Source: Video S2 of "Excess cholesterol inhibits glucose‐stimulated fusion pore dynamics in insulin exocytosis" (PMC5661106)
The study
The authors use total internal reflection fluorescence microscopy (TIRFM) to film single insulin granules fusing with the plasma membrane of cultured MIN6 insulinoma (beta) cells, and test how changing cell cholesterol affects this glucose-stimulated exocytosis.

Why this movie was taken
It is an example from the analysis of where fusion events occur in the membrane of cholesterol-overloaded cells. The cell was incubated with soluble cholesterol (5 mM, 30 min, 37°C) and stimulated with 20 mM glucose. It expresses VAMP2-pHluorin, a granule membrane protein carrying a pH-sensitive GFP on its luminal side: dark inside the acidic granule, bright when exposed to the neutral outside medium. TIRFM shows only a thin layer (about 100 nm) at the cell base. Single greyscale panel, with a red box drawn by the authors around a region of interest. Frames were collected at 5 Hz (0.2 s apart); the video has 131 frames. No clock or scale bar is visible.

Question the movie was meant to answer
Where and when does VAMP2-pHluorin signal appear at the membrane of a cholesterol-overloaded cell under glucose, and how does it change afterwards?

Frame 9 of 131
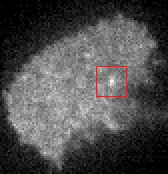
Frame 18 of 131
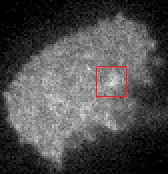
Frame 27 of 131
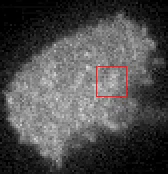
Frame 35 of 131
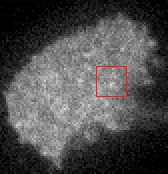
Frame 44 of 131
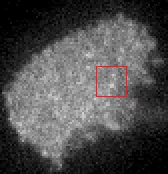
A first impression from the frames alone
Two granule fusions use almost the same membrane point about 19 s apart, with full dispersal between them. Frames: VAMP2-pHluorin appears abruptly at 1.4 s (frame 8), spreads out and becomes hard to distinguish from the membrane. A second abrupt spot appears at nearly the same point at 20.8 s (frame 105), while the rest of the large footprint shows no clear fusion until about 25 s. Knowledge: pHluorin lights up when an acidic lumen is neutralised, and beta cells can reuse release sites; the unloaded cell in Video S1 also shows repeats. Inference: a release site survives collapse of the first granule into the membrane and takes a second granule, or a deeper granule had been tethered to the first. Reopening of the same granule is unlikely because its VAMP2 had dispersed and the second signal is larger. The authors chose the box, so one pair does not establish a preference.

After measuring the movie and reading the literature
Two granule fusions at one membrane spot
In one cholesterol-loaded insulin-secreting cell, a granule-fusion flash appears and spreads into the membrane, and 19 seconds later a second, larger flash starts at the same point within measurement error, which is exactly what the authors made this movie to show.

Three decisive tests could not be run: no granule label shows whether the second event is a new granule, no marker shows a surviving release site, and one chosen clip cannot show a preference. What follows is one pair of events in one cell.

Insulin granules carrying VAMP2-pHluorin are dark until their acidic lumen opens to the medium. In this cholesterol-loaded MIN6 cell a spot lights up in the authors' red box at frame 8 and again at frame 105, 19.4 s later (seen). Drift is at most 0.04 pixel and no frames repeat.

The first spot behaves like the paper's full fusion (Fig 2A): its centre dims while successive rings brighten later. About 31% of the summed excess remains before the second event, so 'full dispersal' is too strong.

The reader's refutation test was sub-pixel separation. On native pixels, onset centres differ by 17-23 nm with errors of about 20-28 nm per axis. Against exact coincidence, later frames of the second spot lie 42 nm away, about two sigma, and the first spot's own centre moves about 80 nm as it spreads. Only the onset points coincide. The second signal is about 1.8 times larger, approximately, because pixels clip. Only one other onset was detected in the footprint.

Two granules at one point is the best reading, about 75%. Reopening of the same granule fits less well with outward spread and a larger second signal. Whether a scaffold survived or a second granule was tethered behind the first is untested.

The finding is the paper's own. The movie underlies Fig 4D, whose legend says the two events share centre coordinates, and the text says superimposed coordinates, 19.8 s apart. The authors count clustered events in 8 control and 6 cholesterol-loaded cells and report a threefold rise; Fig 4B-C, S1, 5F and S2B show further repeated sites.

Repeats occur in 2 of 3 other movies: one clear pair in the unloaded cell of S1, about four of the seven closest in S3, by eye, none in S4. Their presence without cholesterol means this is not specific to loading, consistent with the paper's non-zero control fraction. Insulin secretion hot spots and a liprin-alpha1 scaffold near fusion sites are also published. The observation is accurate; its interest as a discovery is low.

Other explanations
1. Second granule tethered behind or fusing through the first's remnant (about 30%, within the two-granule reading). For: same point, larger second signal; the paper shows repeated fusion at one pore (Fig 5F, S2B). Against: no tubule, and the second signal spreads, whereas the paper never saw compound events spread.
2. Same granule reopening after kiss-and-run (about 10-15%). For: same point; 9% centre excess and 31% summed excess remain. Against: outward spread and a 1.8x larger second signal.
3. Chance coincidence in a selected clip (about 10%). For: selection by the authors. Against: three onsets only, low chance estimate.
4. Drift, splice or display artefact (under 2%). Against: drift at most 0.04 px, no repeated frames.

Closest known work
Nearest: PMC5661106 (source, opened), the same two events, movie and conclusion of same-site fusion; left as new are only the 17-23 nm onset separation, the ring-by-ring spread and the 31% residual. PMC8635970 (passages opened): clustered secretion in mouse islet beta cells with nearest-neighbour analysis; 1.5 um clusters, FluoZin-3, no cholesterol. PMC12393827 (passages opened): fusions lie at or near liprin-alpha1 clusters; adds a site marker, no paired same-point events. PMC10250740 (passages opened): review of insulin secretion hot spots. PMC11795275 (passages opened): sequential exocytosis at one membrane site in human beta cells. PMC3237607 (passages opened): mentions exocytic hot spots in neuroendocrine cells.

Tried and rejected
Fits on enlarged pixels understate error; replaced by native-pixel fits. S1 and S3 pair counts are weak: pixel scale there not established, standing puncta and tubules produce candidates (3 of 7 S3 pairs ambiguous), and uniform placement is a crude null. One movie per condition cannot show a cholesterol effect. The chance estimate for S2 is not a significance test because the clip was selected.

